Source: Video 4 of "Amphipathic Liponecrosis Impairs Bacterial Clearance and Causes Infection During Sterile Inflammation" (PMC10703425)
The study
The authors use patient samples, rodents and cultured cells to ask whether fatty acids not bound to their carrier protein, albumin, affect immune cells and their handling of bacteria. Different fatty acids are compared.

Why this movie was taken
It is one of three matched live recordings (linoleic, oleic and palmitic acid); this one is palmitic acid (PA). J774A.1 cells (mouse macrophage line) are loaded with JC-1, a mitochondrial membrane potential dye: red is the baseline polymeric form, green the monomeric form seen when mitochondria depolarize. PA with a coumarin tracer (shown white) is added after 30 s of baseline; the text gives 250 µM PA with 0.3% DMSO as solvent. Albumin with an Alexa 647 tracer (purple) is added later, after 4 min by the legend (the related figure says 210 s). On-screen labels mark the additions. Single panel, one image every 30 s; the printed clock, read as min:s, runs from 00:00 to 08:30. Scale bar 10 µm.

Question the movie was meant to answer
Do the coumarin and JC-1 signals in the cells change after PA is added, and again after albumin is added, and if so when and where?

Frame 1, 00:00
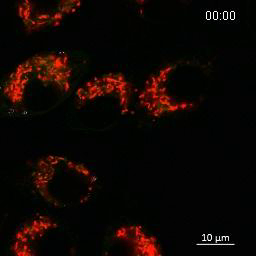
These J774A.1 macrophages are resting with energised mitochondria: JC-1 sits almost entirely in its polymeric form, packed into dots, short rods and small loops that fill the cytoplasm around a dark nucleus. In most cells the mitochondria crowd into a crescent on one side of the nucleus, while one cell carries a thinner, dimmer ring of them, so dye loading, focal plane or potential already varies between cells.

Respiration pumps protons out of the mitochondrial matrix, and the resulting voltage (negative inside) drives ATP synthesis. It also draws in cationic JC-1 until the dye polymerises; if the voltage falls, polymer should give way to monomer, which may spread into the cytosol. Monomer is now only a faint haze among the mitochondria and along some cell margins.

The experiment asks whether unbound palmitic acid, a saturated fatty acid, enters these cells and disturbs that voltage. Free fatty acids can carry protons across the inner membrane or impair respiration, and albumin, added later, could bind and withdraw them. The few coumarin-channel specks at cell edges precede palmitate, so they are probably autofluorescence, debris or detector background, and they set the baseline for judging uptake. No albumin tracer is evident yet.

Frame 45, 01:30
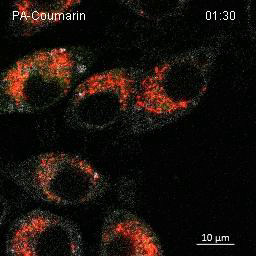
The macrophages are taking up the palmitate tracer within about 30 s of its addition and are still filling at 01:30, while their mitochondria largely hold their voltage. Coumarin, absent from the cell bodies through the baseline, appears by 01:00 as a grainy signal through the cytoplasm and around the nuclei, then gains roughly another 30–55% by 01:30, so entry is fast but not yet balanced by exit. The nuclei stay darker, so the tracer probably partitions into the plasma membrane, ER and other membranes; unbound fatty acids can cross a bilayer in seconds. The tagged tracer may not exactly follow native palmitate.

JC-1 polymer still fills the same perinuclear crescents, with no cell-wide shift to monomer, arguing against immediate collapse of potential. One cell shows slightly more monomer haze, but it had some beforehand. The mitochondria look less crisply separated; early swelling is possible, but the overlying coumarin grain or slight defocus could explain it.

Some edge specks seen before palmitate lie where brighter coumarin patches now sit, perhaps lipid-rich deposits that collect tracer.

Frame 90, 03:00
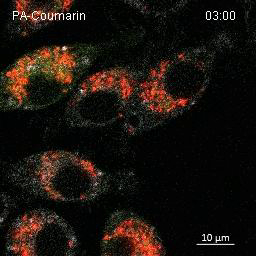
Two and a half minutes into palmitate, most of these macrophages still hold their mitochondrial voltage, and one cell is drifting toward partial depolarisation. That cell, which already had the most monomer haze, now carries about twice its baseline monomer between the mitochondria, spreading through the cytoplasm and into its tapered end. Its polymer stays fairly bright: it has dimmed by under a fifth, no more than in several neighbours, where the coumarin grain lying over the mitochondria could account for it. Probably only some mitochondria are losing voltage, or all are losing a little; uneven dye loading could exaggerate the difference.

Coumarin creeps up a further 10–30% in four of six cells and levels off by about 02:30–03:00, consistent with membrane partitioning having almost reached balance with the medium. A small coumarin-rich patch that has sat among the hazy cell's mitochondria since 01:00 persists, perhaps a lipid droplet or endosome.

In several cells the mitochondria now look like coarser, more separate clumps, which could reflect early fragmentation or a shift in focus. Isolated polymer-positive dots and a small dark, vacuole-like space appear where two cells meet, only at 03:00, so their significance is uncertain.

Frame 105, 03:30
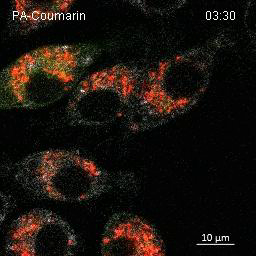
After three minutes in palmitate, these macrophages remain in much the same state: most keep their mitochondrial voltage, and partial depolarisation is still confined largely to one cell. In that cell JC-1 monomer still spreads through the cytoplasm and looks slightly smoother toward the cell margins, but the nucleus is no clearer a site of monomer than before. Its polymer-rich mitochondria stay bright and have shifted into a more continuous arc along the nucleus, so the organelles are moving or the focal plane has changed slightly, and enough voltage remains to hold polymer.

Coumarin stays weak and cytoplasmic, with the same small bright deposits, which fits a near-steady balance between membranes and medium. The isolated polymer-positive dots where two cells meet have persisted, so they are probably real outlying mitochondria, while the dark space beside them is less distinct and cannot yet be called a vacuole.

No albumin label or tracer is evident, making this a reference for judging its effect.

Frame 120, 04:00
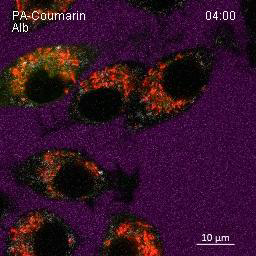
Albumin has reached the macrophages between 03:30 and 04:00 and appears to be drawing palmitate back out of them quickly. Its tracer fills the medium but stays out of the cell bodies and thin processes, so the plasma membranes still exclude a large protein. Within the same 30 s, the cells lose more than half of the coumarin they had gained, including from the process beside the middle cell, while coumarin speckle rises in the medium. Albumin's high-affinity sites probably lower the unbound fatty acid outside, so palmitate leaves the membranes down its gradient. Dilution by the added solution or a focus shift could contribute. A few bright deposits remain, perhaps a pool that exchanges more slowly.

JC-1 polymer persists in every cell. The partly depolarised cell keeps its monomer, a little weaker at its margins but at least as strong beside the nucleus, so the loss of most of its palmitate tracer has not yet restored its voltage. In the other upper cells polymer looks slightly brighter than at 03:30, probably because less coumarin lies over it rather than because voltage has risen.

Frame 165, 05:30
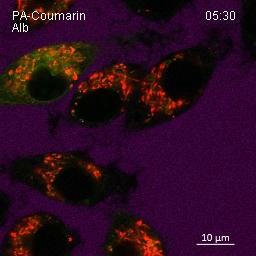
The macrophages have now lost nearly all of the palmitate tracer, in two steps: after the first large loss, about a third of the peak signal was still inside at 04:30, and by 05:00 most cells are close to their baseline. Albumin outside probably keeps unbound palmitate low enough for membranes to empty outward. Only a few coumarin specks remain at cell edges. The medium's coumarin speckle also fell to baseline by 05:00, although albumin-bound tracer should stay there; mixing, quenching on albumin or a detection change may therefore contribute to the second, abrupt drop.

With the coumarin gone, mitochondria reappear as distinct rods, dots and loops rich in JC-1 polymer, and a thin filament lies where the two right-hand cells of the upper group meet. Lasting fragmentation now seems less likely; coumarin grain or focus probably caused much of the earlier coarseness.

The partly depolarised cell has not recovered and is getting worse: between 04:00 and 05:30 its monomer strengthens through the cytoplasm and tapered end while its polymer falls by about a quarter, a shift its upper neighbours do not show. More of its mitochondrial voltage is therefore probably being lost even as palmitate leaves. It still excludes albumin, so its plasma membrane remains a barrier to large proteins.

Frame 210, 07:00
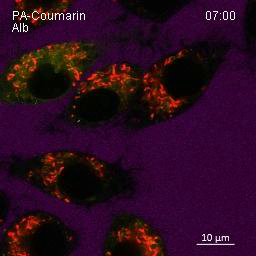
The macrophages stay nearly free of palmitate tracer with albumin outside, and most keep energised, mobile mitochondria. Polymer-rich rods and loops rearrange around the nuclei, which suggests ongoing transport and shape change, though some may simply cross the focal plane. Coumarin shows no return to the cytoplasm; the small deposit at the middle cell's lower edge persists, so that pool exchanges slowly or is not palmitate tracer at all.

In the partly depolarised cell monomer is strongest around 05:30–06:00 and then thins by 07:00, but polymer does not rise in return: it stays a little above half its baseline. Monomer falling without polymer returning does not show recovery; dye leaking out or bleaching, or a focus shift, fits better, even though some of its remaining mitochondria look sharper at 07:00.

A second cell, cut by the field edge, is also losing polymer, down by about a third since 03:30, while the neighbour beside it is steady; uniform bleaching cannot explain that, although focus could. In the middle cell, the strand of mitochondria flanking the nucleus gives way at 07:00 to a weak monomer-tinged haze, either local depolarisation or organelles leaving focus.

Albumin remains outside, and thin processes at the cell edges keep changing shape, so the cells appear intact and active.

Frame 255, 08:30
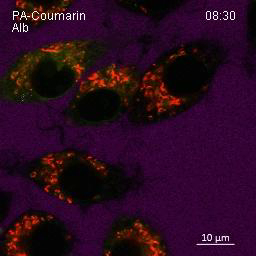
The partly depolarised macrophage is not recovering after at least 4.5 min in albumin. Its polymer falls by about another quarter from 07:00, ending near 40% of baseline, and at 08:30 only a few clusters stay bright. Its monomer haze fades too, though it remains above its starting level, so the cell is probably both holding less mitochondrial voltage and losing dye by leakage or bleaching; focus could contribute. Removing palmitate has therefore not visibly reversed its decline.

The cell at the field edge keeps dimming as well, to about half its 03:30 polymer, with smaller dots, a few of them tinged with monomer, but without a broad monomer haze. This could be a milder or later loss of voltage, or a focus change. The other macrophages keep abundant polymer and mostly low monomer, so their mitochondria stay energised. In the cell below the upper group, rods give way to rounder dots and small rings without loss of polymer, perhaps mild fragmentation or swelling, or curled mitochondria.

Coumarin does not return generally. Specks gather at the depolarised cell's lower margin, where specks also lay before palmitate, so autofluorescence or debris is as likely as retained lipid. The middle cell's edge deposit vanishes by 07:30, so it was not a lasting pool in this plane. Albumin still stays outside, and thin processes keep reshaping, including a curled one beneath the upper cells.

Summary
Macrophage mitochondria pump protons to build a voltage that powers ATP synthesis and concentrates JC-1 into polymer. At 00:00 polymer fills the mitochondria around each nucleus. Palmitate tracer enters by 01:00, within about 30 s of addition, and spreads through the cytoplasm while largely sparing nuclei, probably by partitioning into membranes. It keeps rising to about 02:30–03:00, then holds to 03:30.

Most cells keep abundant polymer throughout. One cell, already hazier with monomer at baseline, gains monomer to about twice baseline by 03:00 and more until 05:30–06:00.

Albumin fills the medium by 04:00 and remains outside the cells. More than half of the cells' coumarin is lost within that first 30 s and nearly all by 05:00, consistent with albumin binding unbound palmitate and drawing it out of membranes. The energised mitochondria then appear as distinct rods and loops that keep rearranging. The hazy cell does not recover: its polymer falls to about 40% of baseline by 08:30, and its monomer fades from its peak. A second cell, at the field edge, loses about half its polymer between 03:30 and 08:30 without a broad monomer rise.

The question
Coumarin: clearly yes. It is essentially absent from the cytoplasm at baseline, rises through 01:00–03:00, holds to 03:30, falls by more than half at 04:00 and is nearly gone at 05:00–08:30. Albumin is the likely cause, but the coumarin grain in the medium also drops abruptly at 05:00, so dilution, quenching or a detection change may contribute.

JC-1: partly. Most cells show no cell-wide shift to monomer after palmitate (01:00–03:30), and albumin brings no clear change. One cell gains cytoplasmic monomer from about 01:30, keeps worsening after albumin and is not reversed by 08:30; another dims during the albumin phase. The matched recordings show that this assay can report a strong response: polymer over the field falls by about 80% with linoleic acid and 60% with oleic acid by 03:30, monomer rises in most or several cells, and albumin partly reverses both. Here the field loses only about 16%, some of it probably coumarin overlay. In endothelial cells, too, linoleic acid uptake and depolarisation were reversed by albumin (PMC9045865). With few cells and no solvent-only control, this movie cannot attribute the changes in its two declining cells to palmitate. Overall, it answers the question partly.

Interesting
1. The cell with most monomer at baseline is the one that depolarises further, and it worsens while palmitate tracer leaves. Pre-existing mitochondrial weakness might set sensitivity to palmitate, but heavier dye loading, light damage or independent decline could look the same. Low confidence, from one cell. Test: score baseline JC-1 ratio in many cells, with TMRM as a second dye and solvent controls, against later change.

2. In the cell below the upper group, mitochondria become rounder dots and small rings by 08:30 while keeping polymer. This could mean swelling, fission or curling without voltage loss. Moderate confidence in the shape, low in its cause, since loops existed at baseline and focus moves. Test: z-stacks with a voltage-independent matrix marker, with and without fission inhibition.

3. No albumin-filled vesicles are evident after at least 4.5 min, although macrophages often take up fluid. Fatty acid extraction may therefore occur mainly outside the cells. Moderate confidence, because small or dim vesicles could be missed. Test: image longer after washout, with a dextran uptake control and endocytosis blocked.

